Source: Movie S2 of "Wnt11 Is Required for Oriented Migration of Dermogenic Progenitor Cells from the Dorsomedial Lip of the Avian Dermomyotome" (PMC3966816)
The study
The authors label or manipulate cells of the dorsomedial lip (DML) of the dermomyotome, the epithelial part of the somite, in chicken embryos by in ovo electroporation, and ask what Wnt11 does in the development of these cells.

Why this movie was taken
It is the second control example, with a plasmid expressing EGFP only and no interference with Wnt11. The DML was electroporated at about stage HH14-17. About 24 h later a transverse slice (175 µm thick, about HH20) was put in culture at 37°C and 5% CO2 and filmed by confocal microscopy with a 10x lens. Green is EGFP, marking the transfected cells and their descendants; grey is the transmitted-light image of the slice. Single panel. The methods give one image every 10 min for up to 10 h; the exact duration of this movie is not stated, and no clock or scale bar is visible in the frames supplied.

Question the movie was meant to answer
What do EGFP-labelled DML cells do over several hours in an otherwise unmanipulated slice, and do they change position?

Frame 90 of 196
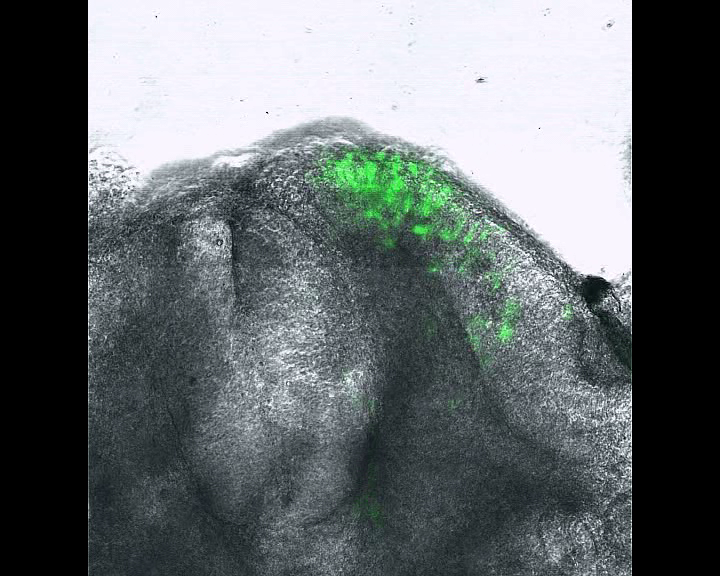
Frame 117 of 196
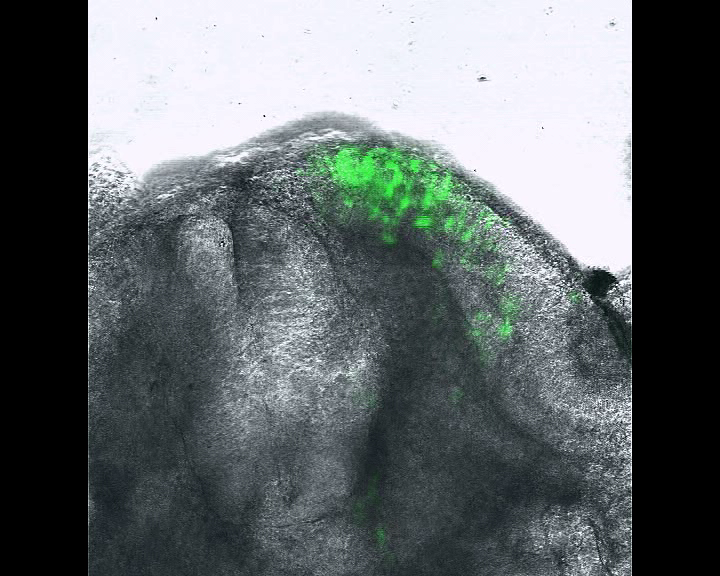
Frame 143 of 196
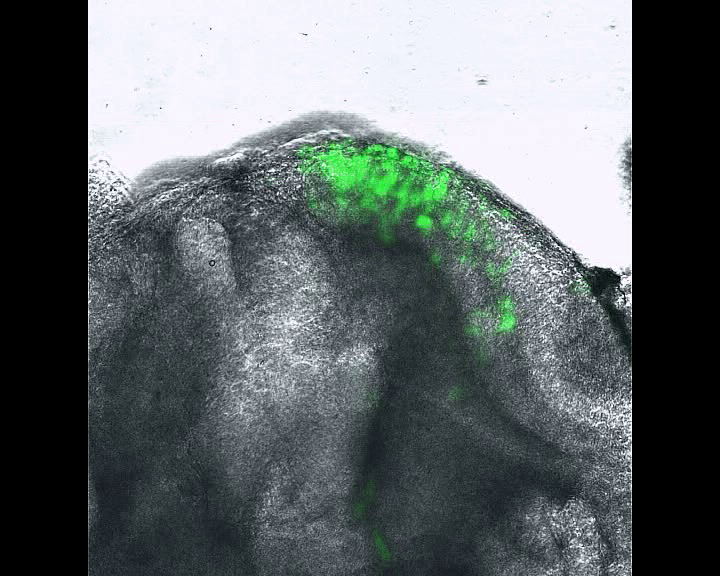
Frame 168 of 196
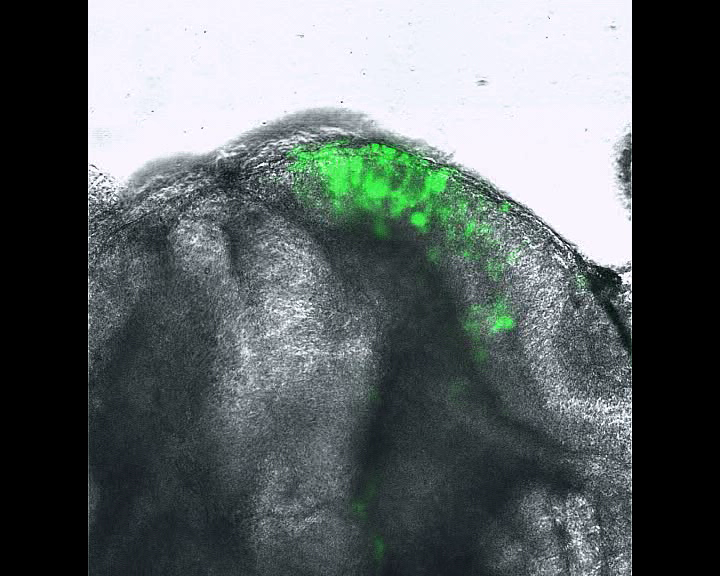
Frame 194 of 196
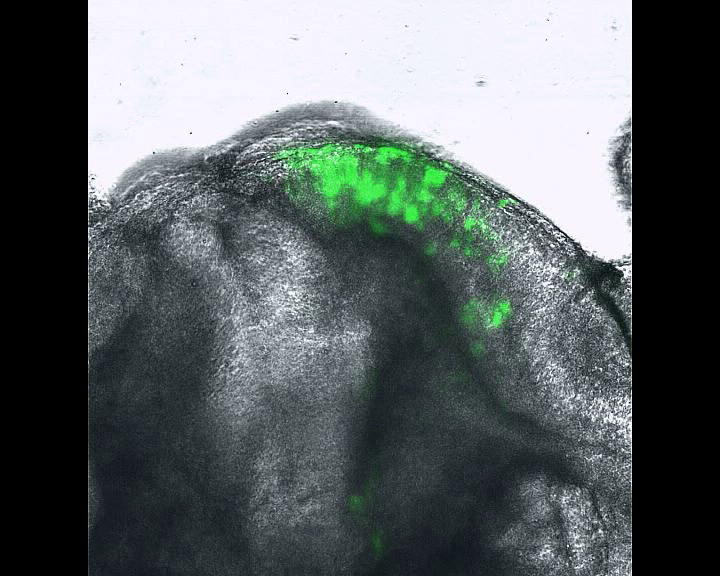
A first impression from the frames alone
The outermost labelled cells rise to the ectoderm, faster than the tissue around them. Seen: at frames 72-83 this faint group lies in the mesenchyme well ventral and medial to the dark clump on the ectoderm. By frame 90 about half that dorsoventral gap is gone, by 117 more, and from about 149 the group sits close to the ectoderm at nearly the clump's level. The clump, used as a local landmark, moves much less. The paired lateral groups do not rise in this way. The notes called this only a modest sign, but over the whole movie it is the best candidate for independent movement of labelled cells toward the ectoderm. Inference: one or a few dermal progenitors may be migrating dorsally, or off-target dorsolateral neural crest, which is known to travel under the ectoderm. Caution: part of the change falls between frames 83 and 90, where focus also steps, so cell identity is secure only from about frame 90. The remaining approach after 90 is smaller but gradual.

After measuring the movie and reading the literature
Outermost glowing speck nears skin; biggest jump suspect
In one slice of chick embryo, a tiny far-lateral speck of labelled cells nears the skin more than the tissue around it in two of five time windows, but over a third of its apparent climb after frame 83 falls in a single image step where the focus or slice position changes and one speck probably replaces another.

What speaks against the finding comes first. It rests on 1 speck in 1 movie. The speck outruns its tissue in 2 of 5 windows and fails to in 3, and 0 of 3 other movies repeat it clearly. The decisive tests, a z-stack and a lineage marker, cannot be run on this material.

Cells leaving the dermomyotome can become myotome or the loose mesenchyme under the ectoderm that later forms dermis. The first reader saw the outermost labelled speck climb to the ectoderm and proposed a dermal progenitor or stray neural crest. The speck is real and present from frame 1. It ends beside the dark clump on the ectoderm.

The steepest rise is not a trackable movement. In one original image step, frames 88 to 90, the position leaps 21 px, 37% of the rise after frame 83, while tissue texture decorrelates (0.58 against about 0.75) and local displacements scatter sevenfold. Before the leap, a second faint spot already sits close to where the bright one appears, above the noise of unlabelled tissue (10 against at most 2.8). Afterwards the lower spot is gone and green has doubled. I infer that one cell or group left focus as another entered, which meets one of the reader's own refutation conditions.

A smaller claim survives. Between 99 and 138 the speck is one compact peak of steady size. It moves 17.1 px outward; 46 tracked unlabelled points move 9.4 px (median), none above 12.0; the clump moves 6.4. An excess also occurs in 47-71 (13.3 against 4.5, maximum 9.7), though the speck is dim then. Neither of the two paired groups shows it. But in 5-41 the speck moves about 3 px inward relative to tissue, in 72-88 it moves with the tissue, and after 138 it lags. So over half of the rise in 99-138 is tissue movement, and about 8 px may be the cell's own. The displacement in the image is seen; active migration, its cause and the cell's identity are untested. Focus drift along a slanted row of cells stays a strong rival.

The control S1 shows no spot reaching its lateral ectoderm; S3, viewed only by eye, shows none; S4 gains a few subectodermal spots that were not tracked.

The nearest paper is the source itself, which reports labelled cells entering the subectodermal space above the neural tube and shows them under the dorsal ectoderm in a fixed section. Crest also uses this space. What is left as new is one lateral speck with a small, intermittent excess: low interest.

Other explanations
1. Purely optical: slow focus drift shows successive parts of a slanted, static row of labelled cells. About 35%. For: the swap at 88>90, brightness rise at 71>72 (1394 to 3235), split and dimming after 141, no excess in 72-88. Against: steady area and good local registration through 96-138.
2. Whole-tissue movement only: about 15%. For: tissue provides +9.4 of the +17.1 px in 99-138; no excess in 3 of 5 windows. Against: speck exceeds every tracked point in 47-71 and 90-138.
3. Identity, off-target dorsolateral neural crest: about 20%. For: a known route between dermomyotome and epidermis. Against: electroporation aimed at the DML; no marker either way.
4. Labelled ectoderm or debris at the clump: about 10%. For: the speck ends beside the clump. Against: it starts about 40 px from it, in mesenchyme.

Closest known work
Nearest: PMC3966816 (opened; source). Same: labelled DML cells, movement to the space under the ectoderm. Differs: its claim is the space above the neural tube and the dorsal mass. What is left as new: one lateral speck with a tissue-relative outward excess in 2 of 5 windows, of unproven identity. PMC6130874 (opened): figure-order correction only. PMC6107556 (opened passages): live tracking of chick dermomyotome cells; directed movement toward the rostro-medial dermomyotome, not to the ectoderm. PMC4233049 (opened passages): crest migrating between dermomyotome and epidermis gives only melanocytes; same space, other cell type. PMC2936895, PMC5765478, PMC4730126: seen in search only, not opened.

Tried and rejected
Single-patch tracks through 88>90 rejected (correlations 0.28-0.62), so no distance across that step is used. Distance to the clump edge rejected: segmented area varies from 465 to 1177 px and the distance is not monotonic. Affine local flow agrees on an excess in 47-71 and 90-138, but in 96-138 its residual is more lateral (+8.1) than dorsal (-4.3 px), and it extrapolates near the ectoderm; forward-backward point tracks were used instead, dropping 11 of 57 points in 99-138. The ectoderm slope varies with time (1.02, 0.87, 0.82); one normal was used throughout. Post-141 centroids not used as one cell. S4 near-edge area is unvalidated. No conversion to micrometres.

